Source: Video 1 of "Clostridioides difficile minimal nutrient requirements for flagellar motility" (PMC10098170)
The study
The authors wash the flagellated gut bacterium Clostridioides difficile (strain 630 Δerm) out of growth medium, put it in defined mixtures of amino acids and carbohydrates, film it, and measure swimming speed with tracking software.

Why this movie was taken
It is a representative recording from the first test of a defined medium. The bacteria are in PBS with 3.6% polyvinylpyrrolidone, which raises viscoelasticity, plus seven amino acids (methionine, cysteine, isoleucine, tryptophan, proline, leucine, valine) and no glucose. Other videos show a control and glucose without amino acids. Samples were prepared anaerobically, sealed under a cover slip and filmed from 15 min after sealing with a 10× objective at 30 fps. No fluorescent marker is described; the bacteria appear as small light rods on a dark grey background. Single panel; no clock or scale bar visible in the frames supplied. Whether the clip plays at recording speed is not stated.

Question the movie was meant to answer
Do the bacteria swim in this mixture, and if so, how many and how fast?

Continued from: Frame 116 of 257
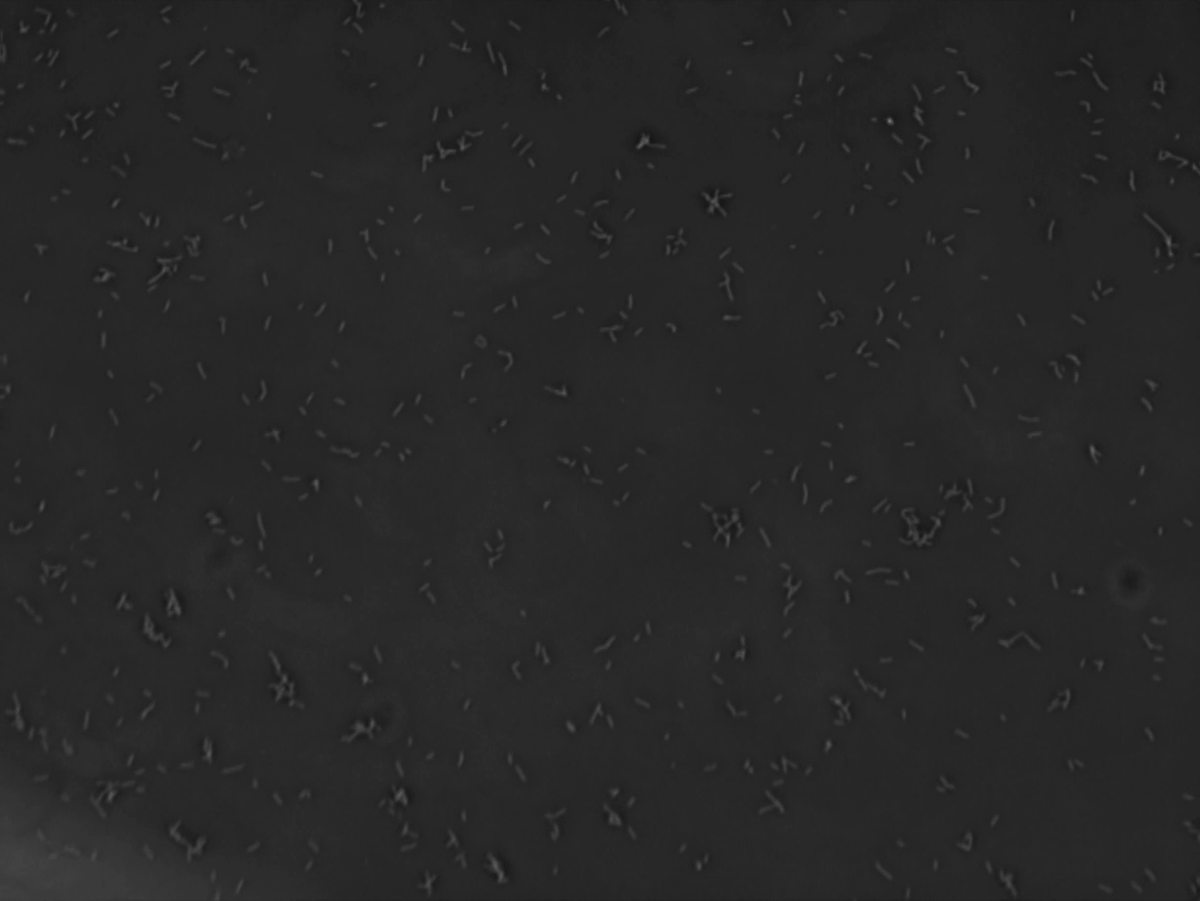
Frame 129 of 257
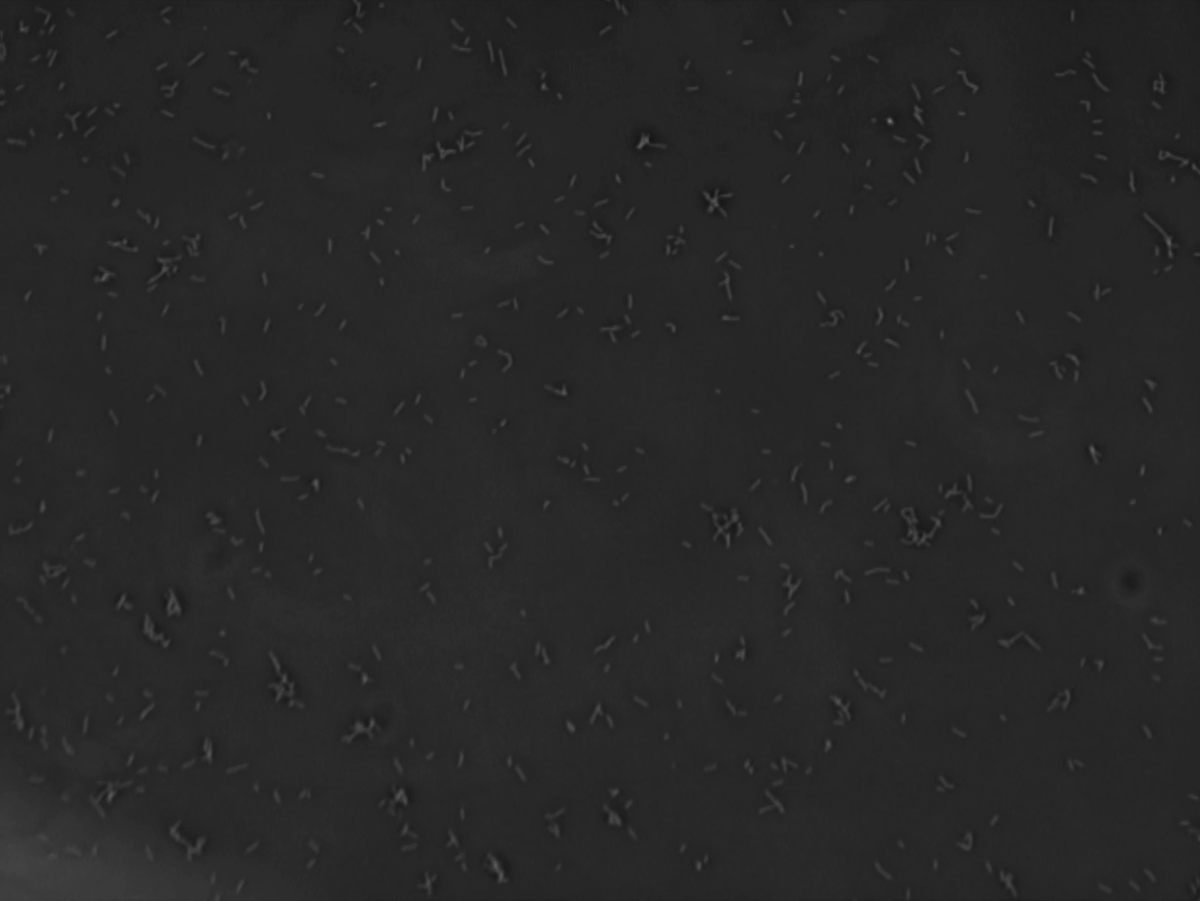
The free *C. difficile* rods keep swimming at about the same slow pace, and some brief contacts prove reversible. Below the ring-shaped cell, the two rods that had met end to end at an angle now appear to draw apart, so they had probably not adhered; weak thrust, or simply passing at different depths, would be enough to separate them. On the left, the mover in the crossed pair continues to back out the way it came. Other scattered singles shift along their axes by about a third of a body length or less, with differing headings and no sign of recruitment or fading motor power.

Near mid-field, a rod beside a small group swings from a slanted to a nearly level orientation early in the interval, with little forward travel. Uneven flagellar thrust or a partly tethered end could turn it, as could rotational diffusion.

The bent chain beside the large right-hand cluster now heads back toward the cluster, still with its bend unchanged and still turning clockwise. A gap separates it from the cluster, so it is not pivoting on an attachment; its whole body is following a tight arc, with the hollow of the bend facing inward. A rigid bend in a self-propelled body explains such a path, and cells nearby do not circulate with it, so a local eddy does not. The compact clusters remain fixed.

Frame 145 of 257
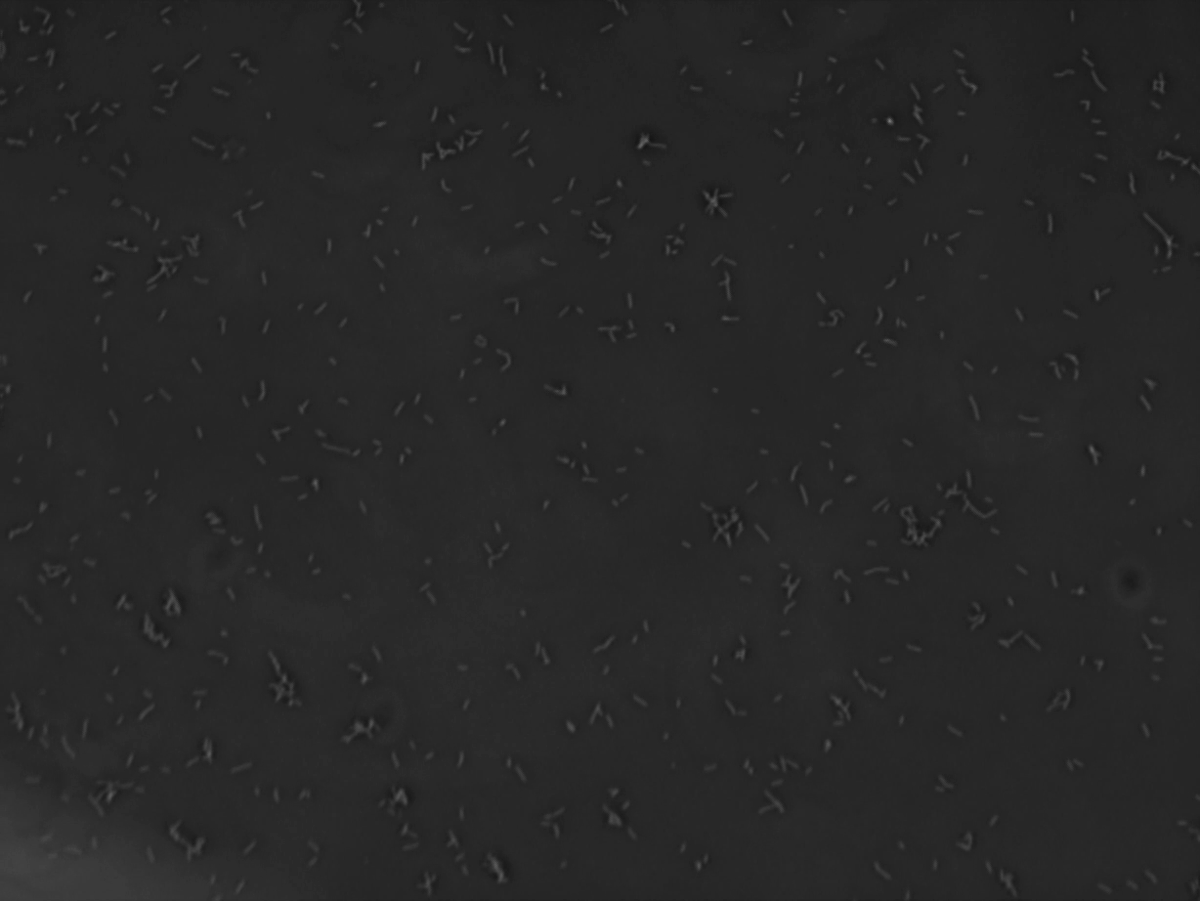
The free *C. difficile* rods keep swimming at much the same slow pace, and this interval is marked by new contacts. Scattered singles advance by roughly a third to two thirds of a body length on differing headings, while the star-shaped and branched clusters between them stay put, so the moving cells' motors evidently remain powered. Below the star-shaped cluster near mid-field, two neighbouring rods close up into an inverted V; whether they stick or merely overlap in depth is open, given that an earlier end-to-end meeting came apart.

The bent chain beside the large right-hand cluster completes its arc back to the cluster, and its leading end now reaches one of the branches. It arrives on the same clockwise course it has held since it swam clear, with the bend unchanged, so its own thrust probably carried it there rather than drift or a tether. Such encounters are one plausible way for clusters to capture cells, but lasting attachment is not shown here. I see no clear recruitment of swimmers or loss of speed.

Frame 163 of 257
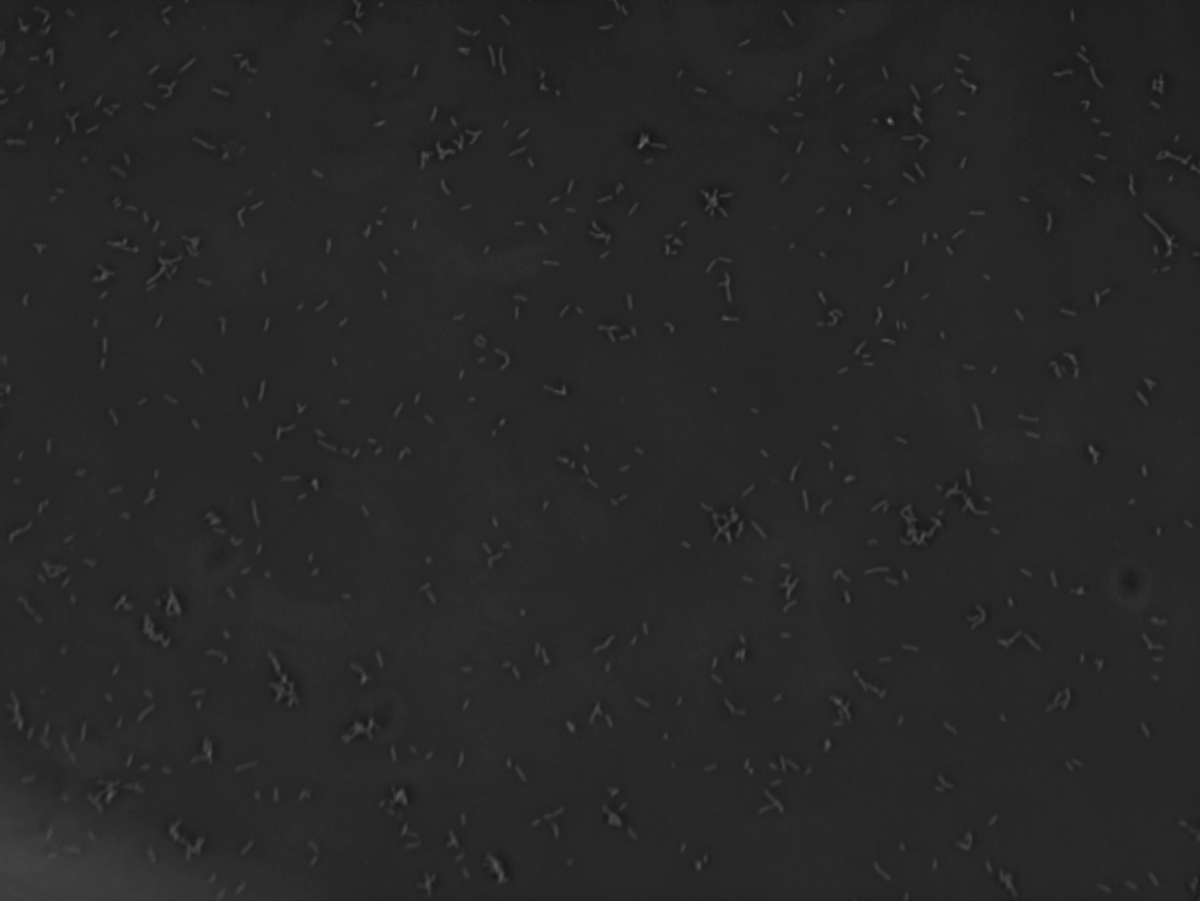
The free *C. difficile* rods keep swimming slowly, and their encounters again end in both separation and continued contact. To the upper right of the ring-shaped cell, a pair joined in an L opens into two distinct rods, one nearly level and one nearly upright. Like the earlier end-to-end meeting, this contact was too weak to hold them, or the cells only overlapped in depth. By contrast, the inverted V below the star-shaped cluster has flattened but not clearly come apart, so brief adhesion remains possible there.

The bent chain beside the large right-hand cluster is not halted by its contact. Its leading part slides in along the branch while its trailing arm is drawn after it and continues to turn clockwise, so it is still being propelled and is either slipping past the branch or passing at a slightly different depth.

Elsewhere, scattered singles move by roughly a third to half a body length or less on differing headings, while the compact clusters stay fixed. The motors therefore show no evident loss of power, and no new swimmers clearly join.

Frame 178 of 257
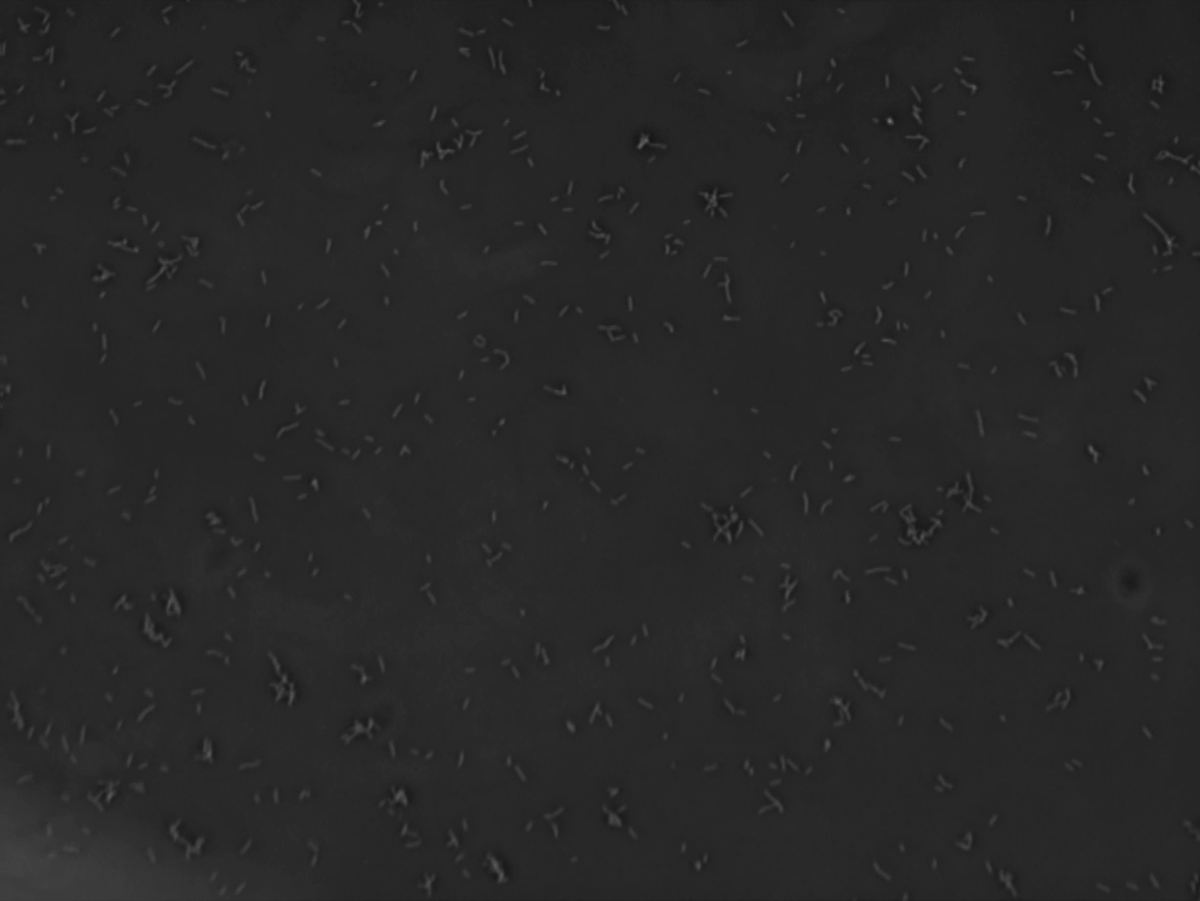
The free *C. difficile* rods keep swimming slowly, and more of their contacts come apart. Above and right of the ring-shaped cell, the two rods that had opened from an L move further apart, the nearly level one tilting as it advances by about half a body length. The flattened inverted V below the star-shaped cluster now appears as separate rods, so the brief adhesion I left open there was probably weak, or the cells only overlapped in depth. A touching pair near the right side also parts.

On the left, the pair that had formed a T and then a cross swings from a hook into one slanted line. These two cells came together as separate swimmers, so this is not a division site straightening. The mover has backed out to its neighbour's end, and the neighbour now turns into line with it; weak end-to-end adhesion or close passage with alignment would both look like this.

The bent chain beside the large right-hand cluster keeps moving through the cluster's branches, its leading arm now pointing up among them and its trailing arm following. Compact clusters remain fixed, and other singles make small gains, with no evident loss of motor power.

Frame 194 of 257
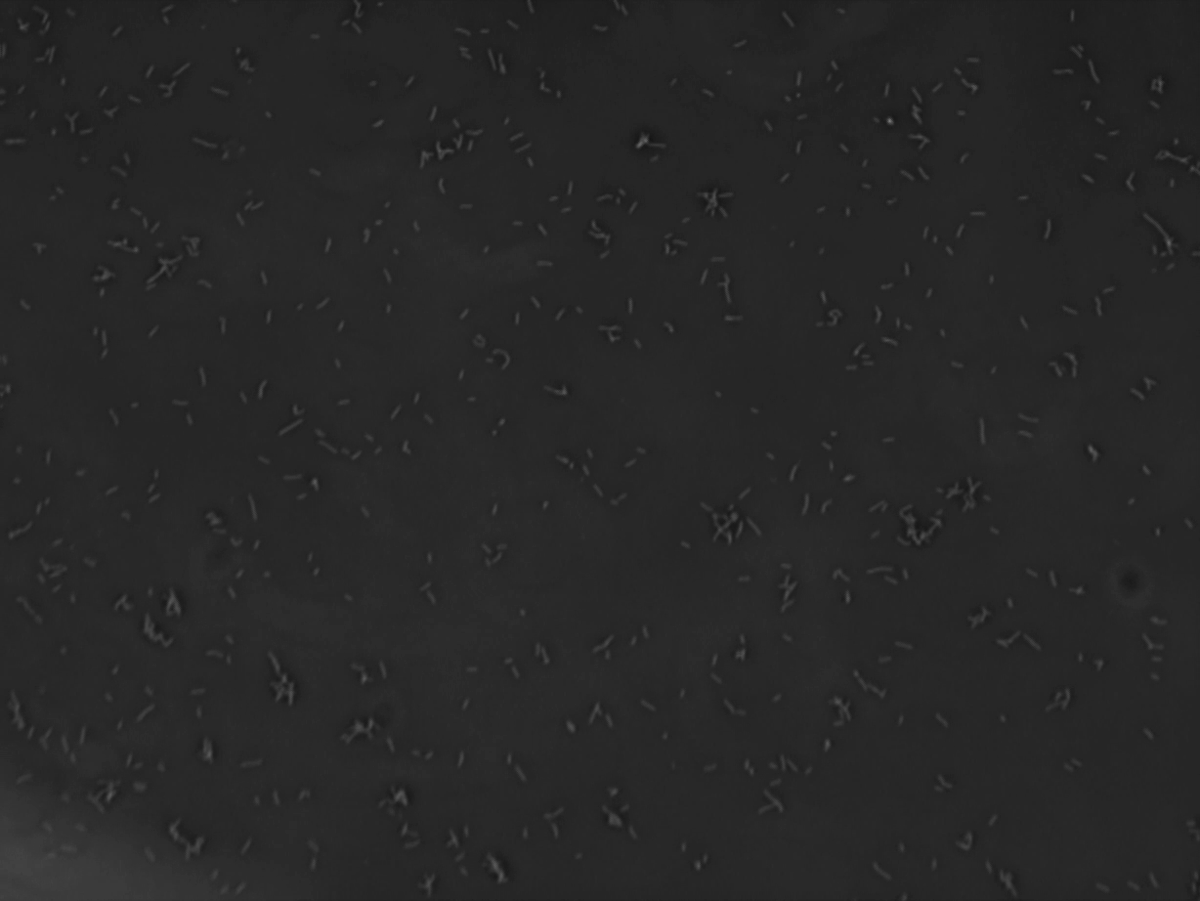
The free *C. difficile* rods keep swimming slowly, gaining up to about half a body length on differing headings, so their motors still appear supplied with ions. Several contacts also loosen. At upper left a bent pair opens into two rods, and above the T-shaped group near mid-field two angled neighbours draw apart, which again suggests weak adhesion or overlap in depth. On the left, by contrast, the two rods that had swung into line stay together as one slanted line. Above and right of the ring-shaped cell, the rod that had begun to tilt advances further and now lies steeply, so its reorientation is gradual rather than a tumble; uneven thrust, drag near the glass or rotational diffusion could steer it.

The bent chain beside the large right-hand cluster now lies across the branches, so the two together look like a compact star. The chain is passing over or alongside the cluster on its circular course, and the star is mostly overlap rather than a tightened attachment. Other compact clusters remain fixed, with no clear recruitment of swimmers.

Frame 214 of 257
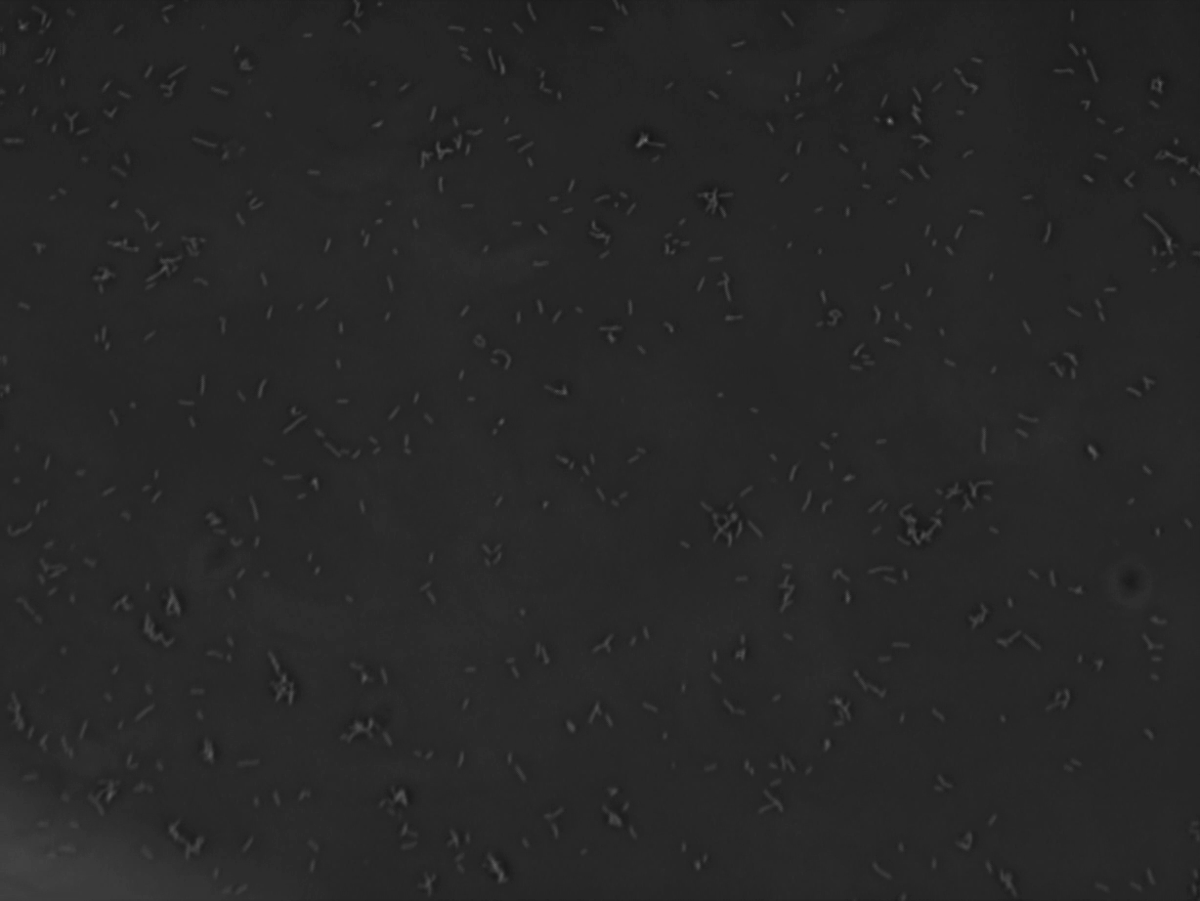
The free *C. difficile* rods keep swimming slowly, so their motors still appear powered, and this interval brings several of them towards neighbours. Above and right of the ring-shaped cell, the steep rod from the opened L and another rod on its far side approach each other from opposite sides, which shared drift would not produce; its former partner hardly moves. In the small mid-field chain of rods, one cell advances about half a body length along its axis until its tip lies close to an angled neighbour. Given the earlier separations, neither approach shows adhesion.

On the left, a curved cell or unseparated pair becomes straighter and more upright. Flexing at a division site would explain this, although rolling of a curved cell could change its projected shape too.

The bent chain beside the large right-hand cluster comes out on the far side of the branches with its leading arm nearly level, the posture it had when it first swam out. It has therefore gone almost once around rather than staying attached, and contact with the cluster neither stopped nor visibly reshaped it. Compact clusters stay fixed, and no new swimmers clearly join.

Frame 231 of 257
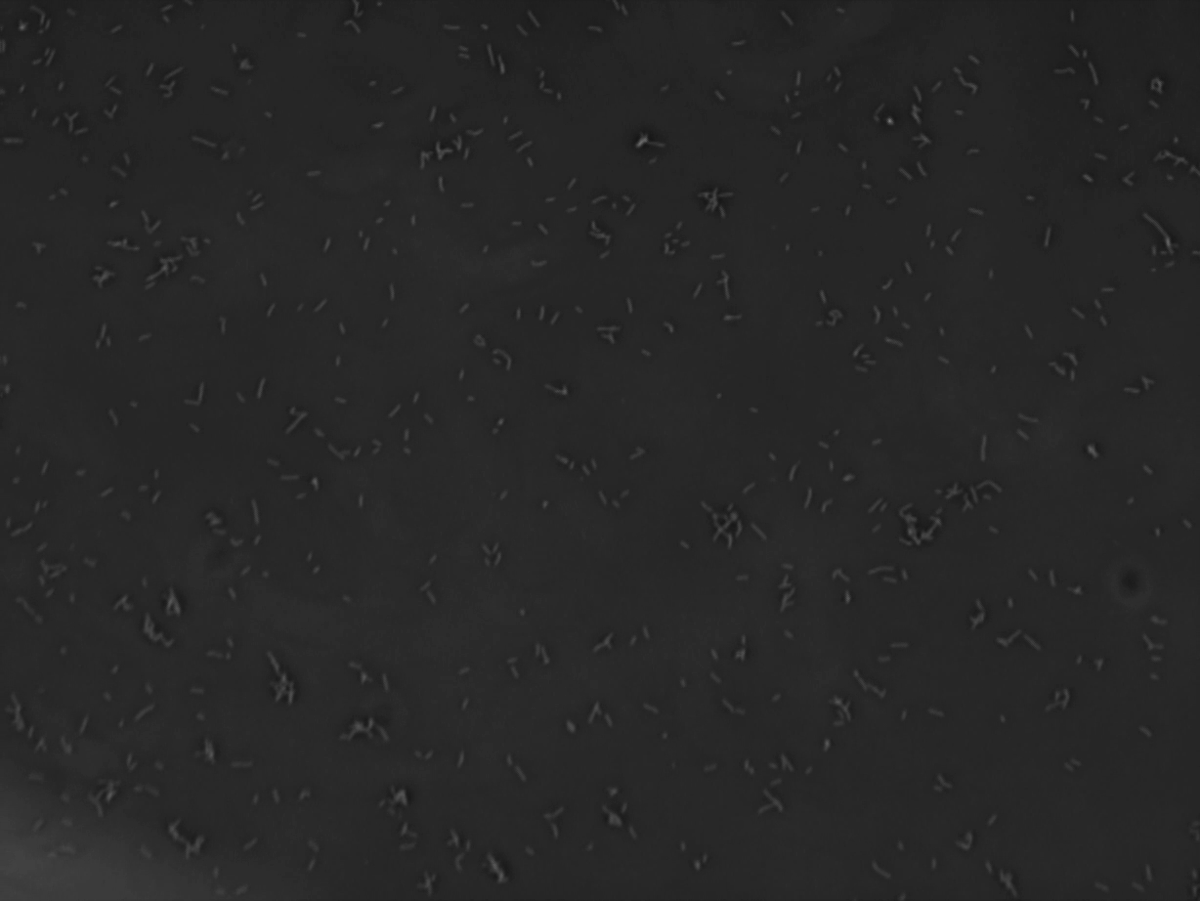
The free *C. difficile* rods keep swimming slowly, gaining up to about half a body length on differing headings, so their motors still appear to have an ion gradient. The clearest encounter is on the left, where a nearly level rod travels along its own axis to the foot of an upright neighbour and forms an L. The upright cell is moving too, by roughly a third to half of its length down its own axis, so two swimmers on nearly perpendicular courses meet here. Further up on that side, two nearby rods close into a narrow inverted V. Earlier contacts came apart, so neither shows adhesion yet.

The bent chain beside the large right-hand cluster swims outward again: its leading part arches away as its trailing end reaches the edge of the branches. This repeats the departure of its first lap, so the cluster has not captured it. Compact clusters and many singles barely move. I see no recruitment or fading of swimmers, so their energy supply appears steady over this short record, though whether the amino acids provide it still depends on the control.

